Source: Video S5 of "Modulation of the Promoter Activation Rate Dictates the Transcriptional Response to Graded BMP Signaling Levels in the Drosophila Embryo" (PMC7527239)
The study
The authors film transcription of endogenous BMP target genes, u-shaped (ush) and hindsight (hnt), in living early Drosophila embryos and use computational modelling to infer transcriptional bursting in single nuclei. They also swap promoters between the two genes.

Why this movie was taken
It tests the role of the promoter. In this hnt>ush line the core promoter of ush, at its own genomic locus, is replaced by that of hnt, with 24 MS2 loops in the 5′ UTR. Embryos carry one MS2 allele. Maternal MCP-GFP (gray) binds the MS2 RNA, so a bright spot in a nucleus marks a site of nascent transcription; Histone-RFP (red) marks nuclei. Dorsally imaged maximum intensity projection, 40× objective, 1 µm sections, 20 s per time point, covering nuclear cycle 14; recordings in the study began before this cycle and lasted 70-90 min. Left panel: both channels; right panel: apparently the gray channel alone. No clock or scale bar is visible in the frames seen.

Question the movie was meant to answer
When and where do transcription sites appear when ush has the hnt promoter, and how do their number and brightness change over time?

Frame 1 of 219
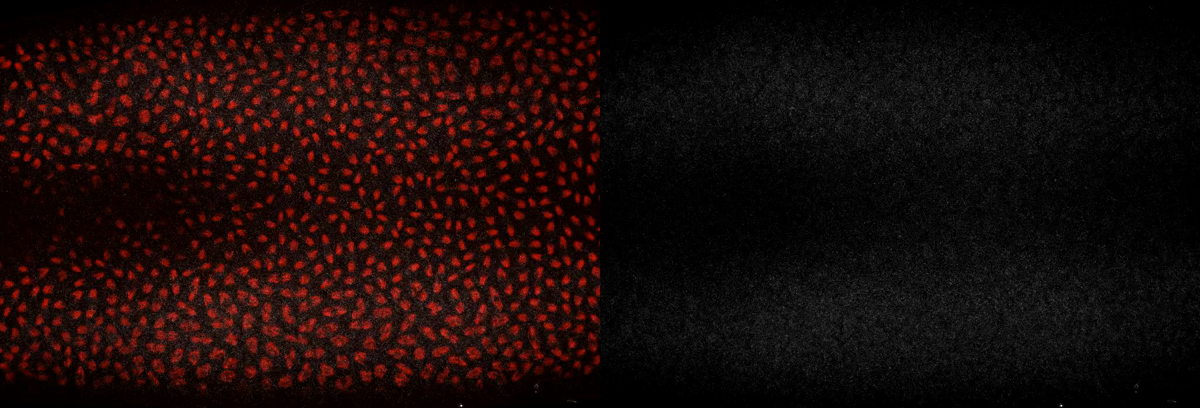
The dorsal side of this embryo is a syncytium, a single layer of nuclei sharing one cytoplasm before membranes enclose them. In wild type, the BMP ligands Dpp and Scw are shuttled toward the dorsal midline by Sog and Tsg during cycle 14. Receptors there phosphorylate Mad, which enters nuclei with Medea and activates target genes, ush in a broad dorsal band and hnt in a narrower one, helping to specify amnioserosa. Here ush keeps its own locus but carries the hnt core promoter, so the movie probes what the promoter contributes to the timing, extent and strength of the BMP response. As polymerases transcribe the tagged allele, MCP-GFP gathers on the nascent MS2 loops as a spot.

The nuclei are probably completing the mitosis that leads into cycle 14: Histone-RFP marks small, compact, irregular chromatin masses, many in close pairs on one flank, like sisters in anaphase or telophase, and more evenly spaced near the midline. This difference suggests slightly asynchronous division. ush appears silent, as expected for condensed chromatin that excludes most transcription: MCP-GFP is only a diffuse haze, without convincing spots. Part of the midline is dim in both channels, probably lying outside the imaged depth, so silence there is less certain.

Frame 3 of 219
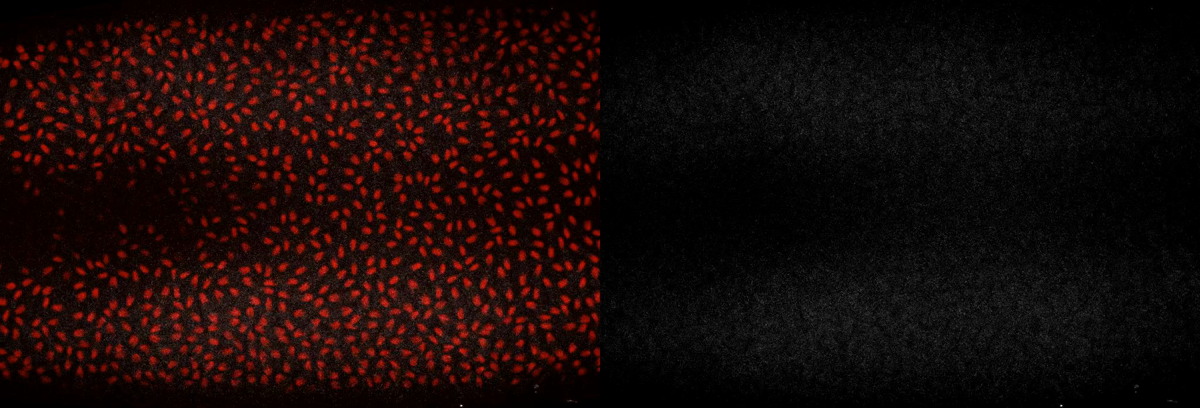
The syncytium is finishing its last synchronised division, with the lateral nuclei catching up with those nearer the midline. On the flank, the larger, ragged Histone-RFP masses, several of them elongated with a gap in the middle, resolve within about 40 s into smaller, denser bodies that are more closely packed. This fits sister chromatids separating through anaphase and then compacting into telophase sets. Midline masses were already small and change little, so they probably divided slightly earlier. This refines the earlier note, because many of the flank masses had not yet fully separated. Such delays are known from the Cdk1-driven mitotic waves of other syncytial embryos, where neighbouring nuclei share cytoplasm but do not divide at exactly the same moment.

MCP-GFP remains a diffuse haze without convincing spots, so tagged ush still shows no detectable transcription. This silence probably reflects mitotic chromatin, so it does not yet test how the hnt promoter responds to BMP.

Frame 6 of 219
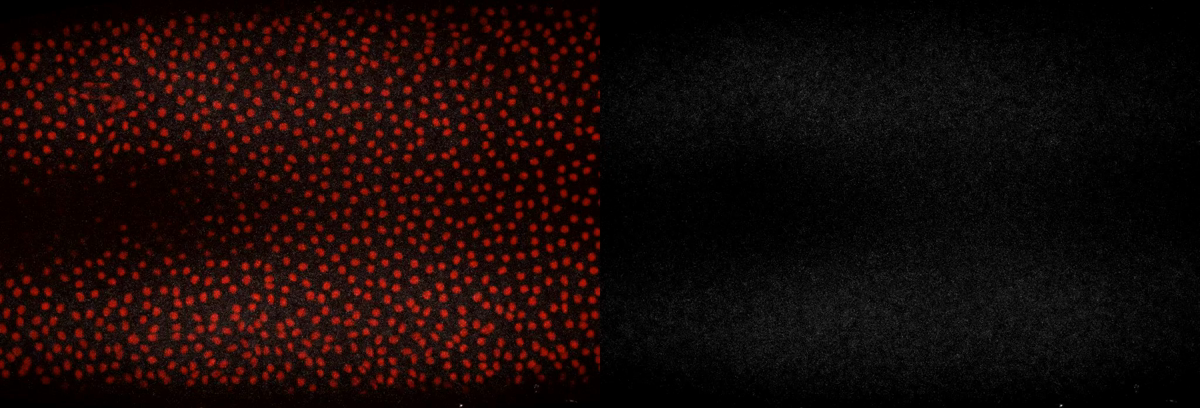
The daughter nuclei are leaving telophase and entering cycle 14. Over about a minute, elongated Histone-RFP bars, many lying in pairs like separated sister plates, round up into compact discs. The chromosome sets are probably being gathered into single nuclei as envelopes re-form, a step this movie does not label. Rounding comes first near the midline, within about 20 to 40 s, while many flank nuclei stay oval and paired for longer, and a few on one flank still look elongated. This supports the earlier reading that the midline leads, but only by tens of seconds. Daughters also become more evenly spaced, perhaps through microtubule asters pushing neighbours apart, as described in other syncytial-embryo work.

The nuclei remain small and have not clearly swollen, so their chromatin is probably still decondensing. MCP-GFP stays diffuse without convincing spots: tagged ush has not yet restarted detectably, so the hnt promoter remains untested.

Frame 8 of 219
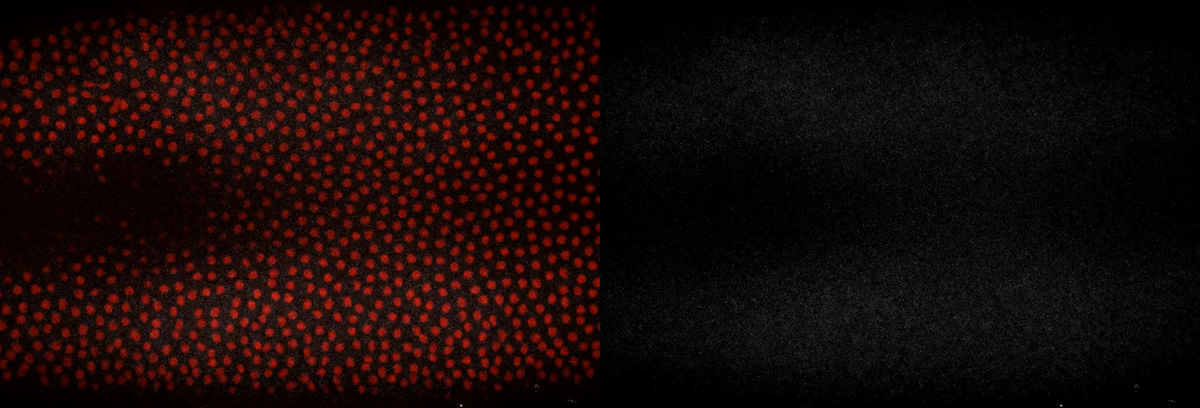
The daughter nuclei are now clearly in early interphase of cycle 14 and have begun to swell, the step still missing in the last note. Over 40 s the Histone-RFP bodies become rounder, slightly larger and less intense, as expected when the same chromatin decondenses into a growing volume, probably driven by import through newly rebuilt envelopes. The flanks largely catch up: most of their oval, paired nuclei round up and move apart into a more regular array, so the midline's head start has nearly disappeared. One small patch on a flank still contains streaked chromatin, perhaps sisters that separated late or incompletely.

MCP-GFP remains a diffuse haze without convincing spots. Decondensing chromatin removes one barrier to transcription, but polymerases must still initiate and copy the MS2 loops before a spot becomes detectable. The silence is therefore still compatible with mitotic recovery, and says little yet about how the hnt promoter reads BMP.

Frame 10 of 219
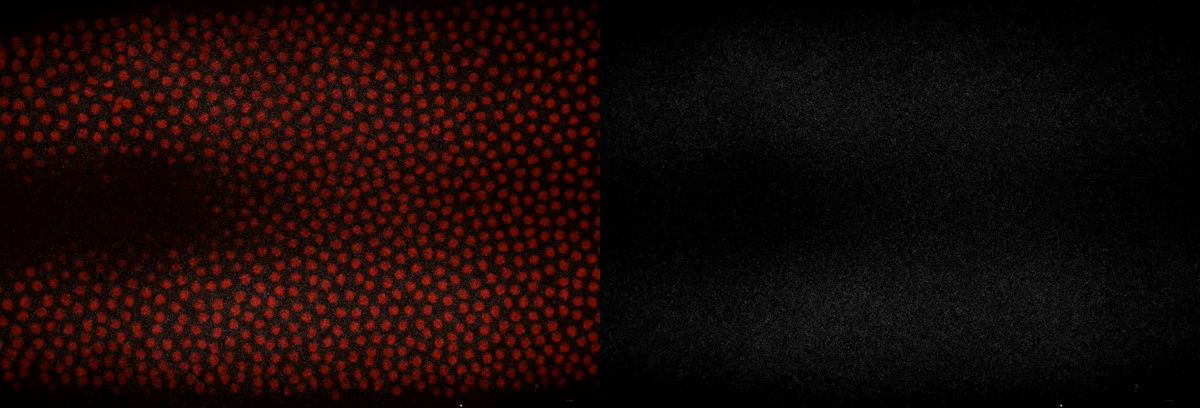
The nuclei keep growing into early cycle 14 interphase. Over 40 s the Histone-RFP discs widen slightly and become paler, near the midline as well as on the flanks, which supports the earlier reading of decondensing chromatin in expanding envelopes. On the flank, most remaining oval or touching neighbours become round and separate, so the array is more even. The nuclei share cytoplasm, so microtubule asters and cortical actin probably set this spacing, though neither is labelled. The small flank patch still holds irregular, bright chromatin, so those nuclei lag or divided abnormally; in other embryos, damaged nuclei often sink out of the cortex, but none is seen doing so here.

Tagged ush remains undetectable: MCP-GFP forms no persistent spot, even over swollen midline nuclei within the imaged depth. Mitotic condensation therefore explains the silence less well now. Polymerase recruitment, MS2 loop synthesis, or still-low BMP signalling could each be limiting, and this movie cannot yet separate them.

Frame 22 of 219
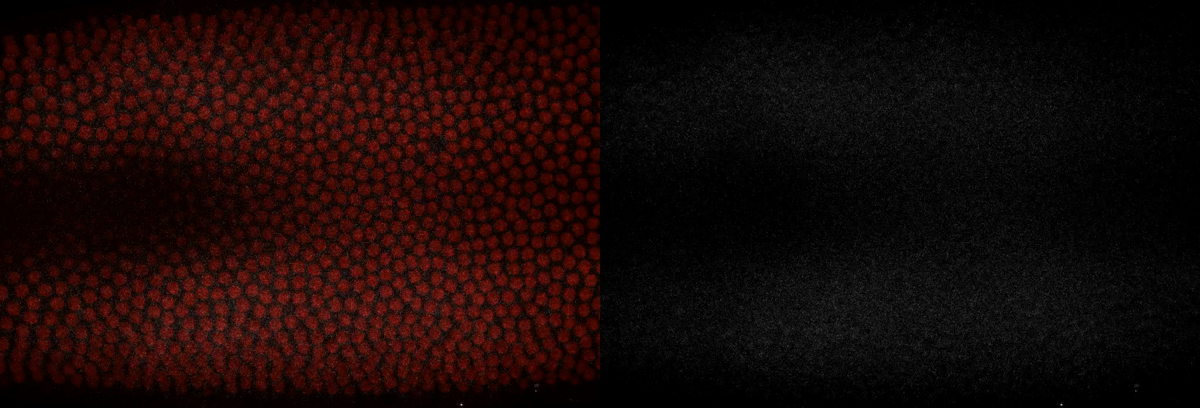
The cycle 14 nuclei complete much of their early swelling over these 4 minutes, mostly in the first 2 on the flanks and more evenly near the midline. Histone-RFP discs broaden, become paler and fill much of the space between neighbours, as expected if nuclear import expands the envelopes while chromatin loosens. In the irregular flank patch, one piece of chromatin stays an elongated rod, squeezed between round, swelling nuclei, until at least 6 minutes, and then overlaps a neighbour. Recovery that slow fits a failed or bridged division better than a simple delay, but the rod is not seen to sink. The nucleus-sized gap beside the midline was already there in the first frames, so any nucleus missing from it was probably lost before this movie. Faint nuclei also appear at the edges of the dim midline region, supporting the view that it is poorly sampled rather than empty.

Tagged ush still forms no convincing, persistent MCP-GFP spot, even in well-imaged midline nuclei. With interphase well under way, simple mitotic recovery is a weaker explanation. BMP signalling may still be accumulating, or the hnt promoter may need more input or time to initiate; this movie alone cannot assign the delay to the promoter.

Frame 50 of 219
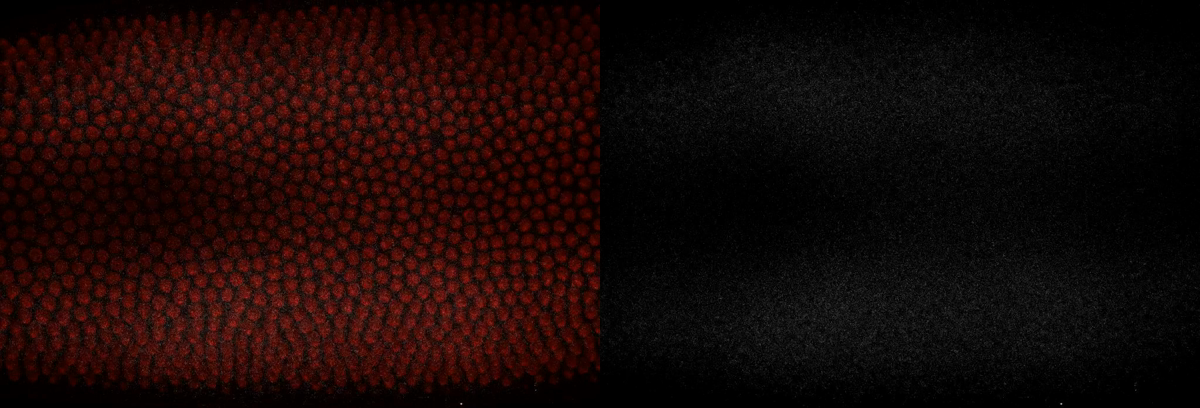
The nuclei are settling into the long cycle 14 interphase with tagged ush still off. Over these roughly 9 minutes, Histone-RFP reveals row after row of round, evenly spaced nuclei across the formerly dim midline, mostly in the first 5 minutes. They appear gradually, from the edges inward and without mitotic figures, so existing nuclei are probably entering the imaged depth. Nuclei elongate basally during cellularisation in other work, which could carry them into the stack; a slight settling of the embryo would look similar. Elsewhere they change little in width, so early swelling has largely ended. The nucleus-sized gap beside the midline has not been refilled.

MCP-GFP shows no convincing, persistent spot, even in well-sampled midline nuclei, though newly visible ones remain dim and could hide weak sites. About 16 minutes into the movie, slow BMP signal build-up, with phospho-Mad still below what this promoter needs, is the likelier explanation, but phospho-Mad is not imaged.

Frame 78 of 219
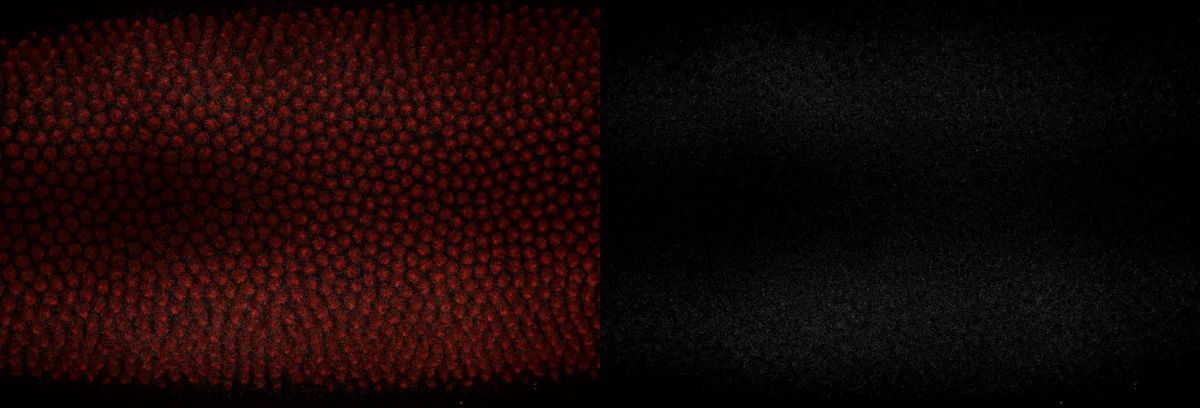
The nuclei stay in interphase with tagged ush still off, but their chromatin is reorganising. Over about 9 minutes, Histone-RFP changes from fairly even discs to discs with one or a few brighter patches, building gradually near the midline and on the flanks. These patches are probably pericentromeric heterochromatin compacting into chromocentres, which other work places in cycle 14, at the apical side of each nucleus. Many nuclei also look slightly narrower, compatible with the apical-basal elongation of cellularisation, though a depth projection cannot show their height. Their arrangement barely changes, as expected now that synchronous divisions have ended.

MCP-GFP remains a diffuse haze without convincing, persistent spots, even over clearly resolved midline nuclei. About 26 minutes into the movie, these long-decondensed nuclei are still not detectably transcribing the tagged allele. Insufficient BMP signal for this promoter remains likely, but dim midline imaging could hide the first weak sites.

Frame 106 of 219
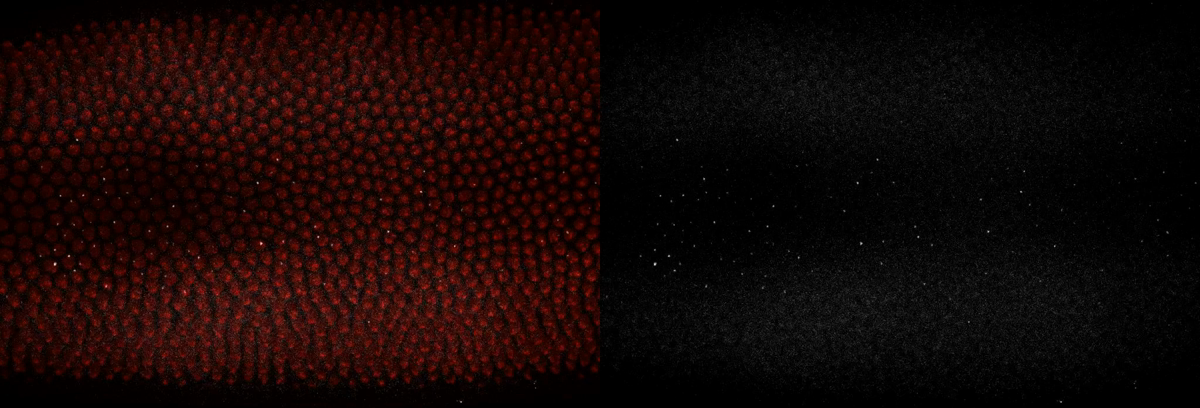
Tagged ush is now switching on, about 30 minutes into the movie. The first one or two MCP-GFP spots appear in dorsal nuclei near one end of the field, roughly ten are visible about 1.5 minutes later, and several dozen by 35 minutes. They are scattered along a dorsal band, densest toward that end, while the flanks stay almost silent. Many active nuclei have inactive neighbours, and the earliest are not clearly at the band's centre. Each nucleus therefore probably crosses into activity by chance, at a rate set by rising phospho-Mad, rather than the band switching on in unison.

Several spots persist for minutes, and some brighten. Because the MS2 loops lie in the 5′ UTR, sites become visible soon after initiation, and brightening probably reflects more polymerases accumulating along the gene. The dim midline can clearly reveal spots, so its earlier silence was probably largely genuine. A graded dorsal input fits this pattern, but only comparison with wild-type ush can assign its timing or width to the hnt promoter.

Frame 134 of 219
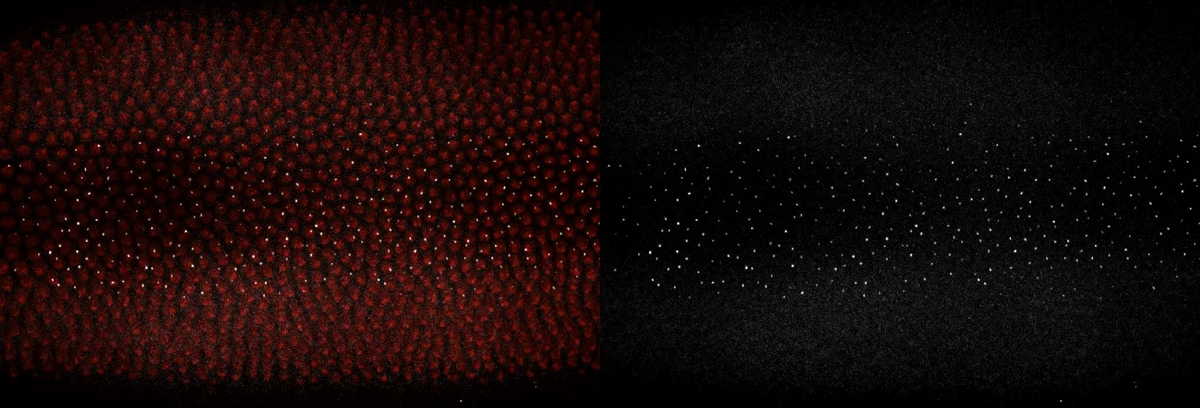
Tagged ush is spreading from scattered nuclei to most nuclei of the dorsal band. Over these roughly 9 minutes, MCP-GFP sites rise from about 70 to about 360, fastest in the first 6 minutes and more slowly later. The end that started behind catches up and overtakes, so that some three quarters or more of the nuclei in the band's core carry a site all along it. Sites had already appeared near both edges of the band, so activation mainly fills in inactive neighbours rather than advancing as a wave from the midline. This supports nuclei switching on individually, probably as phospho-Mad makes activation more likely.

Most sites persist and many brighten, probably as polymerase loading rises and transcribing polymerases fill the gene. Part of the gain is not biological: about 4 minutes in, the whole MCP-GFP channel, including the background outside the embryo, jumps by about 30% within 20 s, but site brightening continues before and after that step. The flanks stay almost silent, and the border spans only a few nuclei, with weak and strong sites mixed there. One isolated flank site, already present before this interval, lasts several more minutes and then fades, so low input may permit occasional activity. The hnt promoter thus supports a robust, restricted ush response; its effect on strength or width still needs a wild-type comparison.

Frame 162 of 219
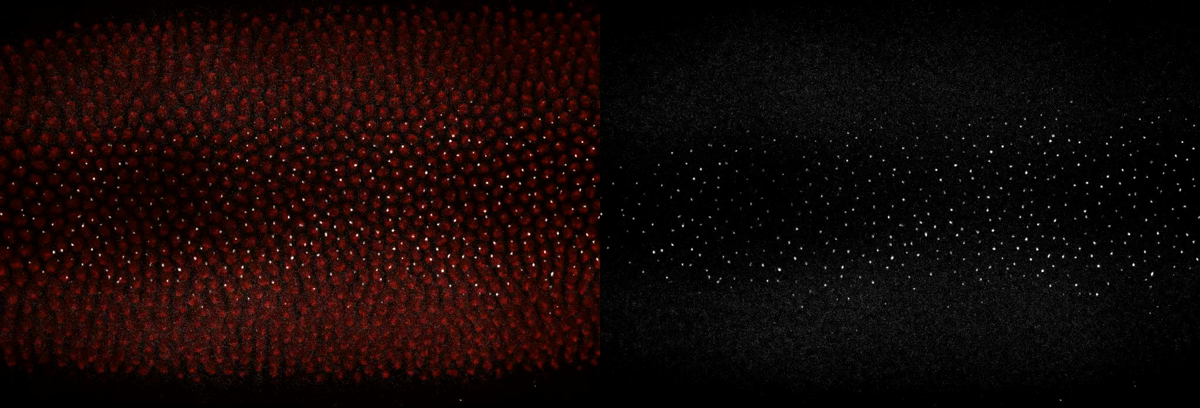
Tagged ush approaches a plateau in the number of active nuclei, with about nine in ten nuclei in the core of the band carrying an MCP-GFP site, except at the end that led activation. Over these roughly 9 minutes, detected sites rise from about 360 to 430, and recruitment mainly fills remaining gaps in the middle and toward the later-starting end. Away from the dim midline region, the band also gains one or a few rows of nuclei on both sides, mostly as weak, scattered sites. Nuclei there probably need longer, or more phospho-Mad, to activate; elsewhere the border hardly moves, and the outer flanks stay silent.

Output now changes mainly within active nuclei, and in opposite directions along the band. Toward the later-starting end, sites brighten by about a quarter, and some stronger ones lie inside the border rather than only at the midline. In the dim midline region near the leading end, sites weaken by about a fifth although their number holds. Histone-RFP barely changes in those nuclei, so loss from the imaged depth explains this poorly; drift in MCP-GFP signal may account for part of it, and polymerase loading has probably begun to fall there. Individual sites fluctuate yet mostly persist, compatible with frequent bursts overlapping along the gene. The hnt promoter therefore sustains ush, without showing a sharp midline peak like that expected for hnt.

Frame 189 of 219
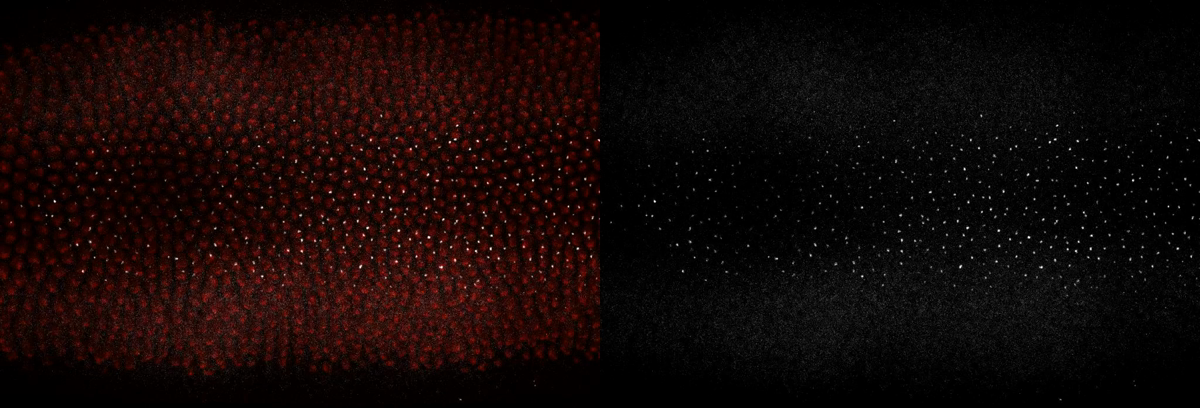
Tagged ush has passed its peak at the end of the dorsal band that switched on first, while most nuclei toward the other end keep transcribing. Over these roughly 9 minutes, about a third of the MCP-GFP sites at the early end disappear, gradually, and the survivors weaken, both around the dim midline region and along that end's flanking margins. Histone-RFP stays almost constant in the dim midline nuclei and is still clear along the margins, so the decline is probably a real fall in transcription rather than nuclei leaving the imaged depth. In the middle and at the later end, more than eight in ten nuclei in the band's core still have a site; at the later end the number holds but typical brightness falls by about a fifth, and some strong sites near the border last throughout.

The band does not widen further, and the outer flanks remain largely silent. Fewer or shorter bursts, or slower polymerase loading, could lower output, perhaps as phospho-Mad falls locally or gastrulation approaches; neither is measured here. Bleaching could also dim sites slightly, but would not remove them from one end only. The hnt promoter thus maintains the dorsal response, but unevenly along the band.

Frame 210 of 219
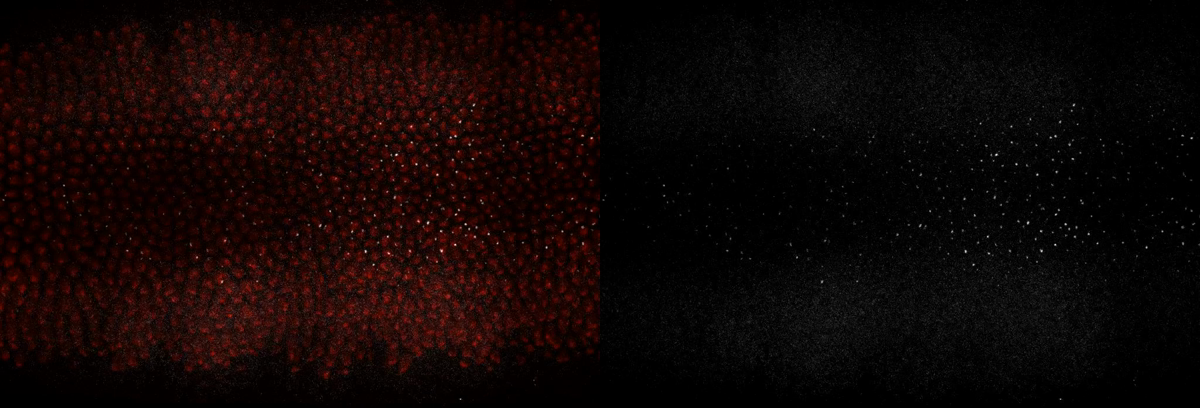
Tagged *ush* is now shutting down along most of the dorsal band, including the end that was still sustaining it. Over these roughly 7 minutes, detected MCP-GFP sites halve, from about 400 to 200, and the remaining ones become weaker. The early-declining end is left with a sparse set of weak sites, and the other end loses sites too. A denser group persists between the middle and that later end, with several strong sites near the border. Many nuclei in the thinning band keep clear Histone-RFP and the flank MCP-GFP haze does not fall in step, so bleaching or depth alone cannot explain the loss, although Histone-RFP drops by about a third at the midline and the far edge of the later end, where depth probably contributes. Polymerase loading is probably falling nucleus by nucleus.

The epithelium also begins to deform. Nuclei in the middle and later part of the band crowd closer, by roughly a tenth, their rows become less regular, and the lateral outlines grow ragged. By about 68 minutes, clefts face each other on the two flanks, near the early-declining end. The cephalic furrow begins as paired lateral indentations at the head-trunk boundary (PMC12527948), so these are probably its first sign, which would place the early-declining end toward the head. Changing BMP input or a developmental repressor could end transcription as gastrulation starts; neither is imaged.

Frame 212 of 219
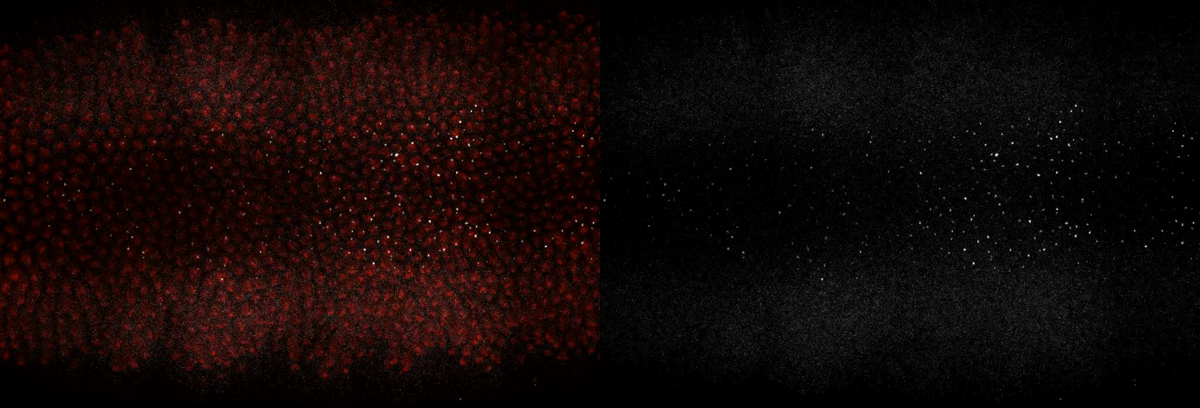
Tagged *ush* keeps transcribing in the remaining active nuclei, with little net change in 40 s: about 200 sites are detectable throughout. The denser group toward the later-declining end holds its pattern. Most of its stronger MCP-GFP sites, including those near the border, can be followed throughout, and the early-declining end keeps its sparse, weak sites. Shutdown is therefore slow compared with this interval. One strong site just inside a border of the band brightens, while some weaker ones dim or become hard to follow. Such divergence is compatible with each allele loading polymerases in its own bursts, but changes this small could also be flicker, or sites moving in depth.

The flank MCP-GFP haze looks stronger only because the whole channel dipped for a single time point at the start of this interval and then returned to its previous level, so it says nothing about the tissue. Histone-RFP dims by only a few percent. The nuclear rows and the facing clefts in the lateral outlines change only subtly, so the early gastrulation reading is neither strengthened nor weakened.

